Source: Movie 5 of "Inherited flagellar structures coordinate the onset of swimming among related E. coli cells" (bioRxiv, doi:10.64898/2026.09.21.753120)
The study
The authors grow E. coli K-12 MG1655 in mother-machine microfluidic chips, narrow dead-end growth trenches fed by flowing medium, and follow flagellar gene expression, flagellar basal bodies and swimming in single cells and their descendants.

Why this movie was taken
It shows the reporter for flagellar basal bodies. The cells carry mLemon fused to FliM, a protein of the flagellar C-ring, on a low-copy plasmid under its native promoter; foci are used to mark hook-basal bodies. Cells grow in conditioned medium (filtered from a bulk culture) in a chip with traps: side-ports whose back-pressure holds swimming cells in place. No mutation is stated, so presumably wild type. One panel shows a row of trenches. The caption calls the foci yellow, but this file is greyscale, so the match rests on file name, single panel and timing. The bright round spot near the top is not explained. Printed clock 0 to 492 min, 83 frames, about 6 min apart; whether 0 is the medium switch is not stated. Trenches are nominally 25 by 1.4 µm. Scale bar 10 µm.

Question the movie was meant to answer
Where and when does mLemon-FliM signal appear in the cells, and what happens to it over time as cells grow and divide?

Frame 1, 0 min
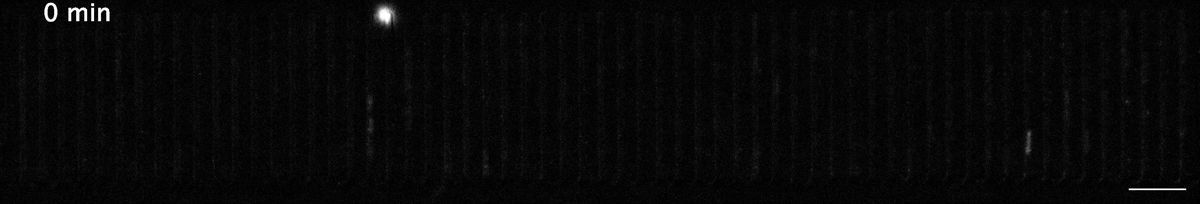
Each trench confines a file of E. coli cells that grow and divide, so relatives stay next to one another while medium flows past the open end. Flagellar genes work as a cascade: the master regulator FlhD4C2 switches on the basal-body and hook genes, including fliM, and later FliA, which drives the filament and chemotaxis genes. Known from other work, FliM is made in the cytoplasm and joins each C-ring, the motor's rotor and direction switch, in some 34 to 58 copies depending on the method and rotation direction (PMC10128058). Diffuse mLemon-FliM therefore reports the promoter's expression and a free pool, whereas a focus suggests assembly at a motor. A focus alone does not show that a filament exists or turns. The experiment asks which lineages build these structures in conditioned medium, when, and how division shares them out.

At the start, most of the population has little or no detectable FliM: nearly all trenches are barely above background, a haze that could be autofluorescence or low expression. A few cells stand apart. One holds signal along a rod-shaped body, and another trench carries a broken line of weaker signal, probably in neighbouring relatives. Expression is thus already uneven among cells sharing one medium. The intense round spot is much brighter than any cell and unexplained, so I do not count it as a basal body.

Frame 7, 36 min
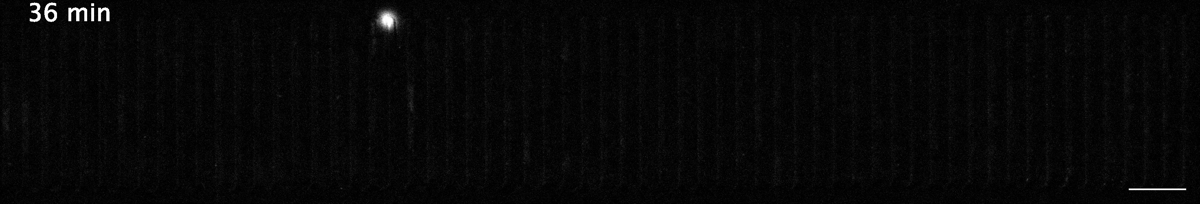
The early FliM-positive cells leave their trenches, while a different family becomes the clearest expressing one. The brightest rod-shaped cell does not simply drift out: it shifts nearly 3 µm toward the closed end by 6 min, then runs about 4 µm the other way, reaches the outlet at 12 min and is absent by 18. Growth of siblings should only push outward, so this reversal suggests swimming against the trap's back-pressure or flow in a loosely filled trench. Its abrupt loss also argues against dilution or bleaching. The broken line of relatives shifts steadily the same way, shrinks and is gone by 24 min, which growth alone could explain. Both make the lower end the likely open one.

Two trenches from the broken line, on the other side of the round spot, a weak stretch lengthens and drifts toward that end, becoming easier to see from 24 min. Its cells are probably growing while making FliM fast enough to offset dilution. It remains mostly diffuse, so I cannot claim assembled basal bodies. Faint signal in two other trenches at 36 min is barely above noise; most cells remain low.

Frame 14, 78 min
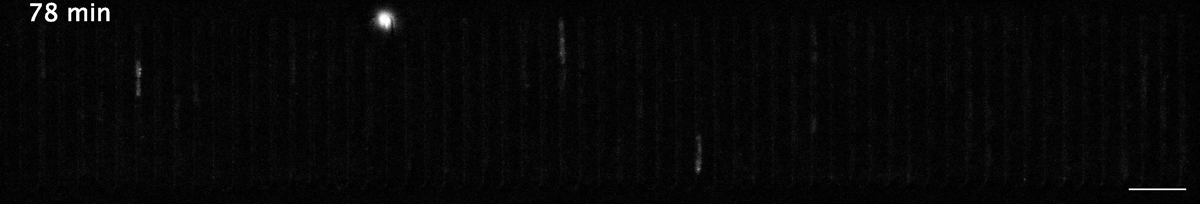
Several separate lineages now raise FliM within roughly half an hour, so expression is becoming more common but stays patchy, with most trenches still low. Cells sharing one medium responding at different times suggests stochastic activation of the flagellar cascade, although small differences in local conditions could contribute.

The family prominent at 36 min reaches the lower end by 60 min and is gone by 66, supporting that end as open. Two other positive cells vanish from higher in their trenches after moving little between frames. Rapid expulsion or swimming out could explain this better than slow pushing, but the interval is too coarse to tell.

Families nearer the closed end stay. One, first clear at 60 min, brightens while its lit stretch lengthens from about 4 to 6 µm, so FliM synthesis is outpacing dilution. By 78 min it shows a dim gap, probably a division site, and uneven bright patches, possible early C-rings not yet separable from the free pool.

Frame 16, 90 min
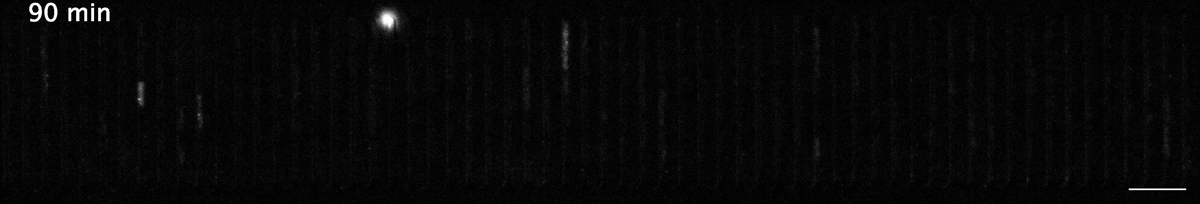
The family that showed a dim gap at 78 min has now divided, and one of its two daughters leaves. By 84 min a clear dark gap separates two FliM-positive sisters. Both inherit the protein, but the outer one is about 30% dimmer, so sharing is only roughly even. By 90 min only one is left, probably the sister nearer the closed end, judging by the slow drift. The lost sister was still some 8 to 12 µm from the open end, while its family moved only 1 to 2 µm per frame. Growth alone is therefore unlikely to have pushed it out; swimming out is plausible, but rotation was never seen. The positive cell near the open end also disappears by 84 min, which ordinary outgrowth could explain.

Point-like spots now stand out within diffuse signal: one near an end of the remaining sister, several along the closed-end family. These are probably C-rings assembling from the free pool. Another lineage near the divided family steadily brightens, so activation continues, still in a minority.

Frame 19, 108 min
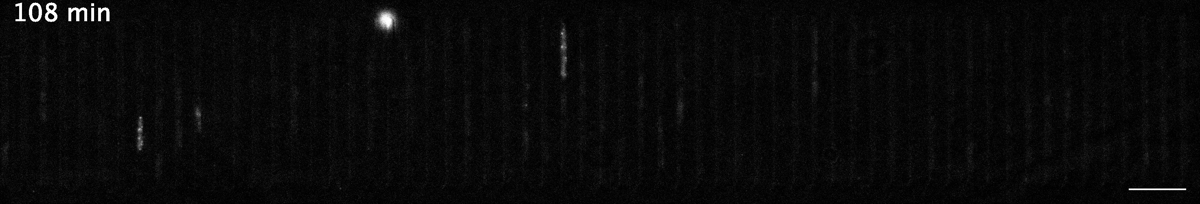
Two FliM-positive lineages now show more basal-body-like foci or divide, and one cell moves in a way growth alone cannot explain. The remaining sister lengthens from about 4 to nearly 6 µm, while its single clear spot becomes several along the body by 102 min. Free FliM is probably joining new C-rings as synthesis continues. The family at the closed end also becomes more punctate, though slightly better focus could contribute.

That same sister shifts about 8 µm toward the open end by 96 min, drifts a little further, then returns about 4 µm by 108. Pushing by growing neighbours should not reverse, so swimming held by the trap's back-pressure is plausible; passive flow in a loosely filled trench remains possible.

The nearby brightening lineage elongates and separates into two similarly bright daughters by 102 min. The one nearer the open end is gone at 108, repeating division followed by loss. Elsewhere another lineage faintly rises, but most stay low.

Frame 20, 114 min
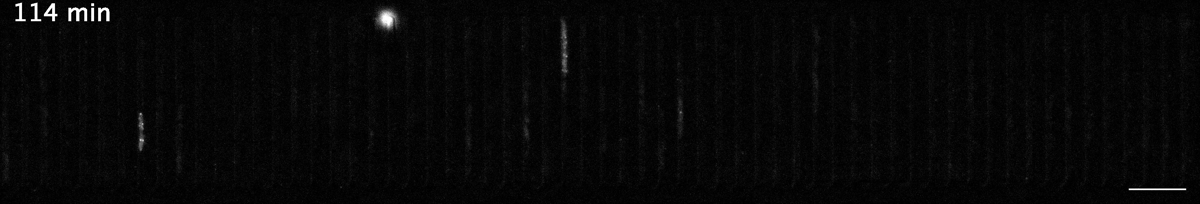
The brightening lineage has now lost its second daughter as well, so both products of that division left the trench within about 12 min. This cell still lay roughly 6 to 11 µm from the open end at 108 min and is absent at 114. Slow pushing by growing neighbours is unlikely to carry it that far in one interval, and dilution cannot erase its signal so fast. Swimming out is plausible but unseen, and passive flow in a loosely filled trench could also carry it away.

The sister that moved back at 108 min now holds its place and reaches about 7 µm, so it is still growing with its FliM retained. The closed-end family also persists, but its foci look smoother. That is probably focus or cell rotation, not loss of C-rings, so counting foci here is unsafe.

Another lineage drifts openward and lengthens slightly while staying visible, suggesting synthesis keeps pace with growth. Most cells remain low.

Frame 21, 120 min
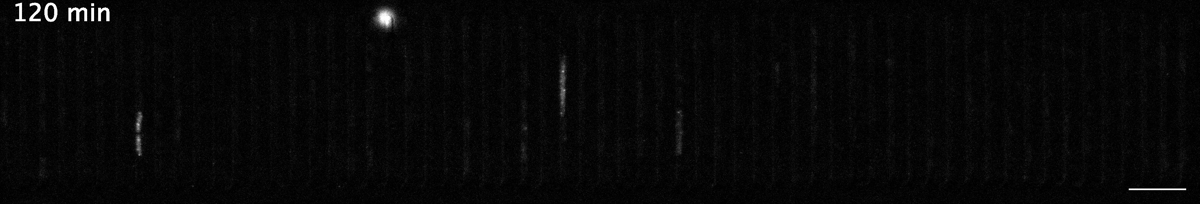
The closed-end family leaves its end of the trench and shifts about 7 µm toward the open end, while staying together as one continuous lit stretch. It lengthens only slightly, to about 10 µm, so growth accounts for well under 1 µm. The space it left behind is as dark as an empty trench, so no cell behind it pushed: the innermost cell moved too, and the FliM-low relatives ahead appear to have shifted as well. The column was probably moved by flow in a loosely filled trench, or by swimming in which its cells stay together or are not yet separated.

Several sharp foci remain along these cells. These are probably C-rings carried along in the cell envelope, which fits the earlier smoothing being optical.

The sister in the second expressing trench stays put and reaches about 8 µm, with a possible dim constriction near its middle. A lineage drifting openward becomes a little clearer, so synthesis probably keeps pace with growth. Most cells remain FliM-low.

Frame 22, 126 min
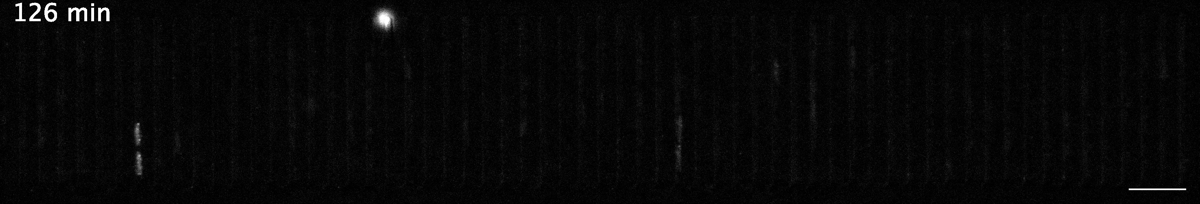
The most strongly expressing family leaves its trench as a group, taking its foci with it. At 120 min this lit stretch was about 10 µm long and still about 9 µm from the open end; now no part of it remains. Dilution or bleaching cannot erase it in one interval, and pushing by growth is too slow. Following its earlier jump, this suggests swimming out or flushing from a loosely filled trench. The faint haze of FliM-low cells also falls along the whole trench, to the level of the permanently dark trench under the round spot. Its FliM-low neighbours therefore probably left too, so escape was not confined to the expressing cells.

The sister in the second expressing trench has divided where the dim constriction appeared. Its two daughters, each about 4 µm long and similarly bright, show that both inherited FliM; brighter patches in each could include C-rings. Both shifted openward, and one nearly reaches the outlet.

The drifting lineage lengthens and may be separating too. Faint signal becomes clearer in a few cells deeper in other trenches, probably new expression.

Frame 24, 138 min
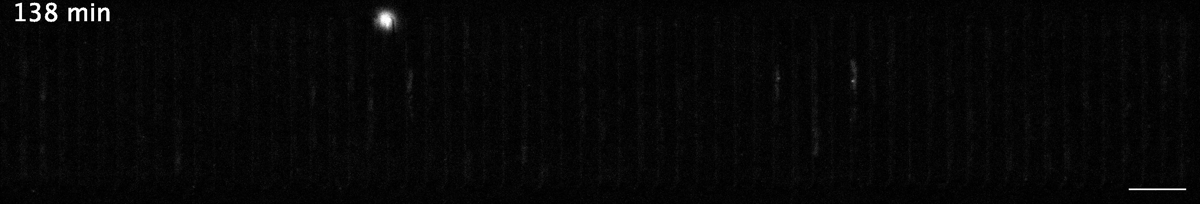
The strongly expressing generation has now emptied out, while new families deeper in their trenches switch on FliM. Both sisters in the second expressing trench are gone by 132 min. Outgrowth could explain the one at the outlet, but the other was still about 6 µm inside, so swimming or flow is likelier. The drifting lineage had probably separated, as suspected: at 132 min one cell of about 5 µm remains, and by 138 it too is gone. Overall signal therefore falls because cells leave, not because they visibly shut the promoter off.

A family nearer the closed end, barely detectable at 126 min, brightens at each frame, so synthesis outpaces dilution. By 138 min it has a sharp spot within diffuse signal, a possible early C-ring, and a dimmer stretch beyond, perhaps a relative. A neighbouring family also holds a spot, another drifts openward still diffuse, and one elsewhere becomes clearer. Activation stays staggered and confined to a minority.

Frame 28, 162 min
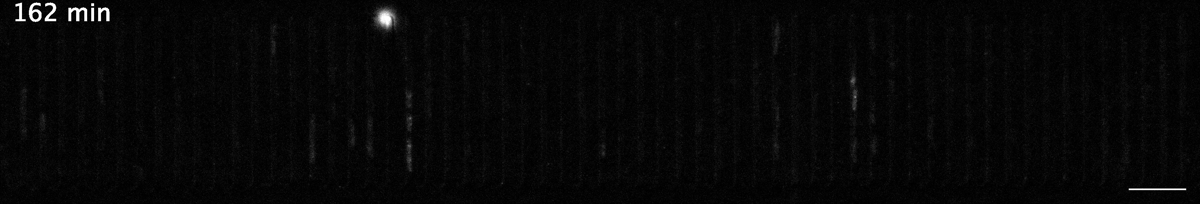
More lineages are now raising FliM, and two families stay put long enough to pass the protein to several relatives. In the trench just past the round spot, the lit stretch grows steadily from about 6 to 14 µm and brightens, so synthesis outpaces dilution. By 162 min two dark gaps divide it into three positive segments, probably separate cells, and spots in the middle and outermost ones could be C-rings. The family with the sharp spot lengthens similarly and separates into brighter and dimmer relatives, its foci concentrated in the brighter ones.

The other spotted family instead dims while its stretch lengthens, so dilution may be overtaking synthesis there, though a focus change could contribute. Near the closed end of that trench, and of another farther away, other cells become positive.

A lineage first clear at 150 min drifts openward and disappears at 162; from about 5 µm inside, outgrowth, flow or swimming could explain it. The trench directly under the round spot stays as dark as it has been throughout and is probably empty. Most cells remain low.

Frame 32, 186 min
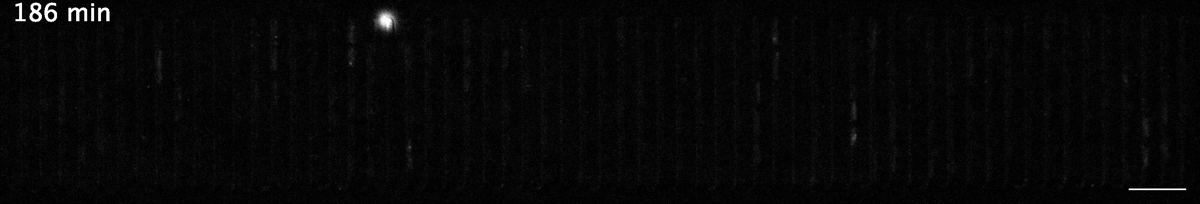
FliM-positive families again leave as groups while cells deeper in the trenches renew expression. In the trench just past the round spot, the three-segment family stretches to the outlet, about 14 µm, at 168 min, but by 174 only one cell of 3 to 4 µm is clearly lit. It drifts openward, shows a point-like focus, probably a C-ring, and stays. Another lineage lengthens from about 8 to 12 µm and brightens until 180 min, then vanishes whole at 186. Its inner end lay about 11 µm from the outlet, so swimming or flow is likelier than pushing by growth.

The sharp-spot family loses about 70% of its signal between 168 and 174 min, so its bright, many-foci cells probably left along with the dim outer ones. Two short segments remain, probably dimmer inner relatives carried openward; they brighten again by 186.

One trench loses its outer positive cells by 180 min while a faint stretch at its closed end brightens and gains a spot. A cell that stays behind can thus found a new positive family. By 180 another trench, with no FliM-positive cell, loses even its haze from end to end, so a trench can empty without visible flagellar expression.

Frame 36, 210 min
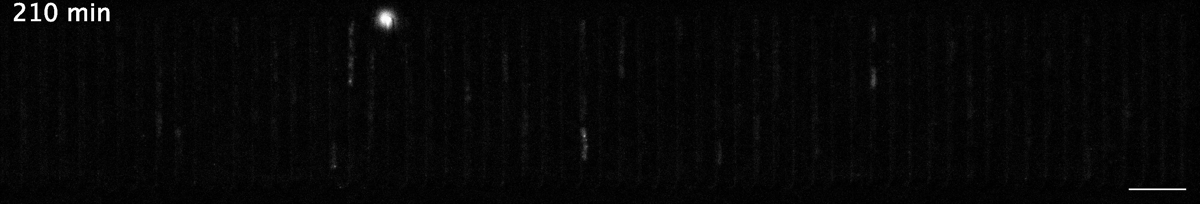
The population keeps turning over its FliM-positive families: older ones leave while cells nearer the closed ends renew the signal. The single cell left in the trench just past the round spot is gone by 192 min. The sharp-spot family loses one of its two remaining cells by then; the other drifts about 4 µm openward, dims, and is absent by 204.

Two trenches before the round spot, a closed-end family lengthens from about 8 to 11 µm and brightens, so synthesis outpaces dilution. Several foci by 204 min suggest its cells carry multiple C-rings.

Elsewhere a cell barely visible at 192 min is clearly positive at 198, shifts about 8 µm openward by 204, then returns about 2 µm and shows sharper foci. That reversal repeats the earlier one: swimming against trap back-pressure is plausible, but so is flow, and better focus may exaggerate the foci.

Another lineage separates into a bright outer cell and a dimmer inner relative, perhaps unequal expression. A few families fade in place, where dilution and focus cannot be separated.

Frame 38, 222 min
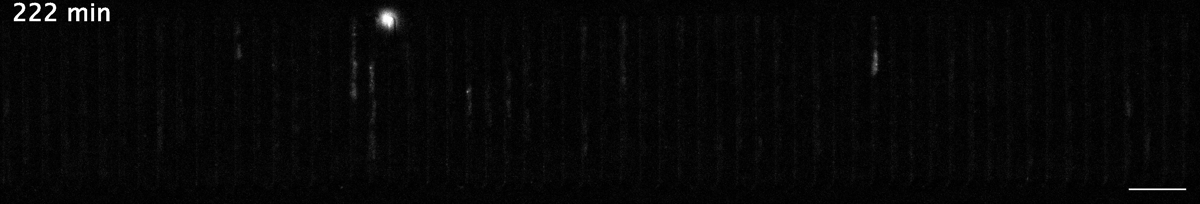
The cells are renewing FliM expression from inside the trenches about as fast as the outlet removes it. The many-foci cell that reversed earlier moves nearly 3 µm openward, with its brightest focus carried along, as expected for a C-ring fixed in the envelope. It reaches the outlet at 216 min and is gone by 222, while its dimmer inner relative follows by about 5 µm. That suits the whole column moving outward, so exit needs no swimming here. Another positive cell near its outlet also leaves.

In the trench just before the round spot, whose earlier positive cells had left at the outlet, a new family brightens markedly along about 16 µm and separates into segments, with a focus near its inner end. Low cells left behind have probably switched on fliM. The neighbouring closed-end family reaches about 14 µm, brightest outermost, so synthesis keeps pace with growth.

Farther along, the bright outer cell moves about 2 µm back toward its dimmer relative, closing most of the gap. Swimming or flow in a loose trench could explain this. Several new cells also rise, one with a focus.

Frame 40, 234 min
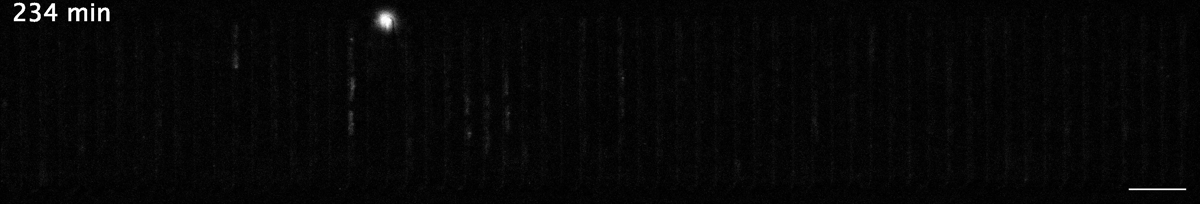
The trench just before the round spot loses its entire expressing family in one interval, just as its cells had accumulated more FliM. By 228 min its inner cell, about 6 µm long, had brightened, carried two or three probable C-rings and backed about 2 µm toward the closed end, opening a gap from its outer relatives. At 234 min all are gone, including that cell, some 15 µm inside, and the haze of FliM-low cells drops along the trench as well, so they probably went too. Neither growth nor dilution explains the retreat and mass loss; swimming or flow could. Farther along, the bright outer cell also vanishes from deep inside, while its dimmer relative stays, faintly positive.

The neighbouring closed-end family persists. Its outer cells separate and advance about 6 µm while an inner focus moves only about 1 µm. Growth pushes outer cells more than inner ones, but the widening gap suggests they are also loosely packed.

The cell near another closed end lengthens without obvious dimming, so synthesis roughly keeps pace; a few mid-trench families also lengthen, some dimming.

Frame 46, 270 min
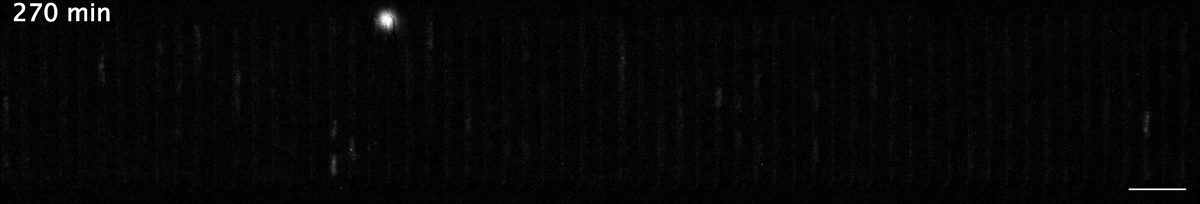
The generation that was brightest at 234 min mostly leaves, and newly expressing cells replace it. In the family two trenches before the round spot, the bright cells move outward about 2 to 3 µm per frame through 252 min. A sharp focus travels with them, as expected for a C-ring fixed in the envelope. The outermost cells reach the outlet and then disappear, leaving one dimmer cell by 264 min. This gradual exit fits pushing by growth. Their relatives nearer the closed end fade almost to background, so synthesis there has probably fallen and growth is diluting FliM, though focus may contribute. The three mid-trench families also drift out or dim by 264 min.

Next door, a cell faint at 252 min is clearly positive by 258, reaches about 6 µm, and by 270 has become two daughters. Both carry FliM, but the outer is about twice as bright, so division need not share the protein evenly. Their gap of nearly 3 µm suggests loose packing. Several other cells brighten, some near closed ends and one far along the row, so activation remains staggered and confined to a minority.

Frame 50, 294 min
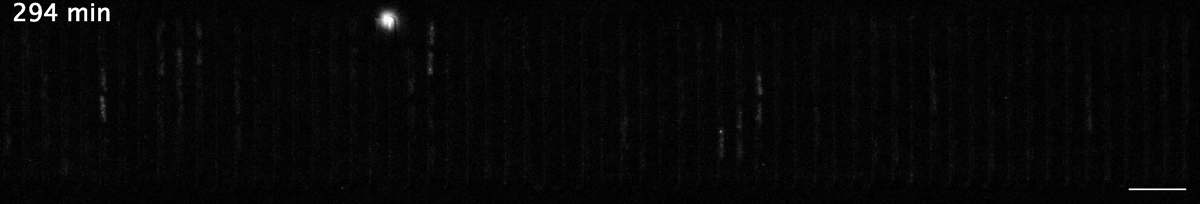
Expression shifts toward the inner halves of the trenches: cells there keep making and sharing out FliM while their relatives nearest the outlet leave. Of the two daughters from 270 min, the outer one, already at the outlet, is gone by 276. The inner one advances about 3 µm per frame and is gone by 288. That steady pace suits pushing by growth. The cell far along the row is only about 2.5 µm long at 282 min, perhaps after division and loss of a sister, then disappears.

The closed-end family two trenches past the round spot stays anchored, roughly doubles to 9 µm, brightens and separates into segments, so synthesis outpaces dilution. Near the row's start, a cell shows two nearly equal halves at 276 min and has separated into two daughters by 288. Both inherit FliM, but the outer is then about twice as bright, with a probable C-ring visible, so the sisters part company within about 12 min.

Mid-row, a drifting cell carries a sharp focus near its inner pole, while a nearby family brightens and separates. Several long stretches dim elsewhere, as dilution or focus could explain.

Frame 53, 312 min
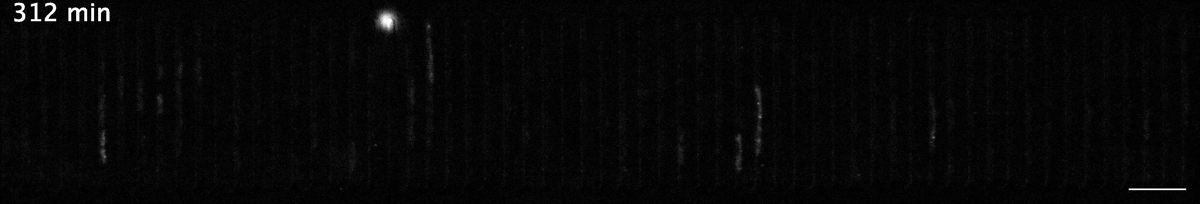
The cells are widening expression without keeping every carrier: several families keep making FliM as they grow, while others reach the outlet and leave. Mid-row, the cell with the focus near its inner pole slides to the outlet by 300 min and is gone by 306, which outgrowth could explain. Two trenches over, a family lengthens from about 9 to 12 µm and gains several foci. Synthesis is outpacing dilution, and free FliM is probably entering C-rings. Farther along, another brightens, reaches about 10 µm and shows a focus by 312.

Near the row's start, the two sisters stay unequal. The outer remains more than twice as bright as it advances about 2 µm per frame and reaches the outlet, a pace suiting growth. The inner lengthens from about 4 to 6 or 7 µm at nearly constant brightness. Both must therefore still be adding FliM, the outer about as unequally as at division.

The closed-end family beyond the round spot holds its place and lengthens slowly, but its total signal stops rising after about 300 min, a first hint that synthesis is slowing. Nearby trenches show faint new signal, but most cells remain low.

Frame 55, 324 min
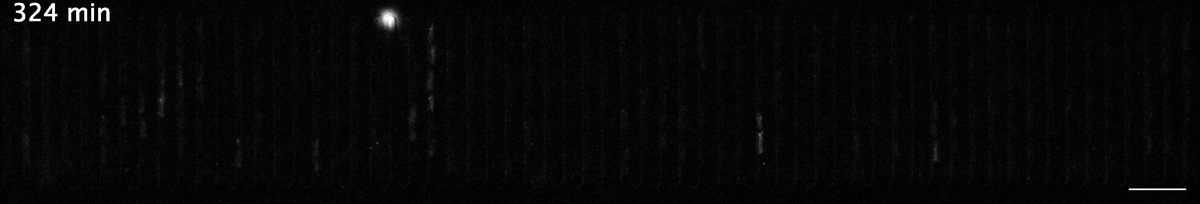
The cells that had built up the most FliM mid-row are leaving, while the closed-end family keeps dividing and passing the protein on. The 12 µm mid-row family separates into two multi-focus groups by 318 min; by 324 the outer group is gone from near the outlet and the inner has advanced about 4 µm. A narrow gap suggests it comprises two sisters, each with probable C-rings. Next door, one cell with a focus at its outer pole remains at 318, then leaves; outgrowth could explain both exits.

Near the row's start, the bright outer sister vanishes by 318. At 312 it was a constricted, probably dividing cell of about 6 µm whose outer end lay at the outlet, so outgrowth into the flow could account for the loss. Its dim relatives remain.

Beyond the round spot, the closed-end family stretches from about 11 to 15 µm and separates into several positive segments, through growth plus widening gaps. Its total signal hardly changes while its innermost cells dim, so the cells are mainly dividing existing FliM among themselves. Another early-row family brightens in place, so synthesis outpaces dilution there.

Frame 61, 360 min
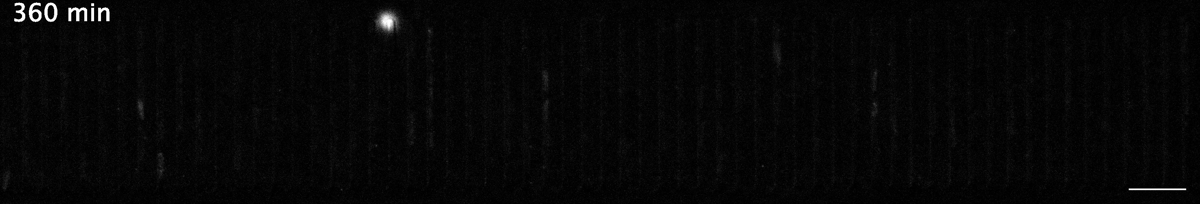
The long-lived closed-end family beyond the round spot is ending its expression pulse without leaving. Its total signal stays near its plateau to about 342 min, while the lit stretch spreads from about 17 µm at 336 to most of the trench by 354. Brightness in its innermost cells falls by more than half over the same period. Synthesis has probably stopped, so growth is thinning the existing pool and pushing the outermost relatives toward the outlet; a focus shift could contribute. A spot near the innermost pole is still visible at 360 min, plausibly a C-ring left in the old-pole cell, because assembled rings are shared out whole rather than thinned.

The two brightest families farther along leave by export instead. The mid-row sisters advance about 4 µm, reach the outlet at 336 min and are gone by 342, which suits outgrowth.

Few cells remain strongly positive at about 342 min, then new lineages rise. Two, well inside their trenches, brighten from 342–348 and each shows two positive segments by 360, probably sisters that both inherited FliM. Another cell near a closed end and one early in the row also brighten.

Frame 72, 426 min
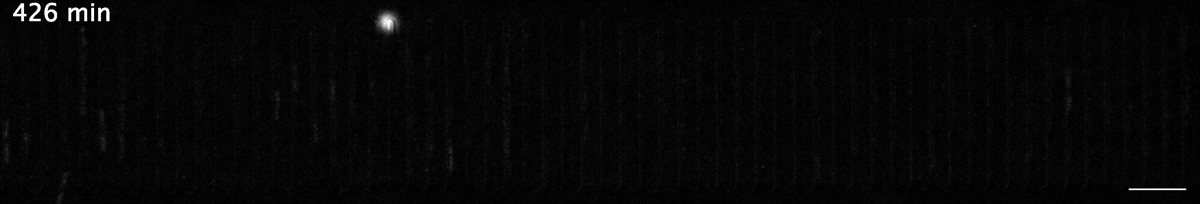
The cells that carried the most FliM leave or dilute it away, and by 414 min expression is rising again mainly in lineages early in the row. Far along the row, the closed-end cell that was positive at 360 dims as its inner neighbour lights up against the closed wall by 366. That innermost cell brightens, reaches 6 to 7 µm by 402 with several probable C-rings and separates into two segments by 408. By 414 it is gone from some 18 µm inside, and even the haze of its FliM-low neighbours drops along the whole trench, so the entire file left. Swimming or flow is likelier than outgrowth.

Of the two-segment families, the farther one gains foci by 372, shrinks to one cell by 384 and disappears by 396. The other stretches, drifts outward and fades, suggesting dilution is overtaking synthesis. The family beyond the round spot also fades almost completely, supporting an expression pulse that ends in place.

Early in the row, one stretch lengthens from about 10 to 14 µm between 414 and 426, with a possible inner focus. Its neighbour has brightened since 384. A positive cell lies obliquely at one outlet, possibly emerging.

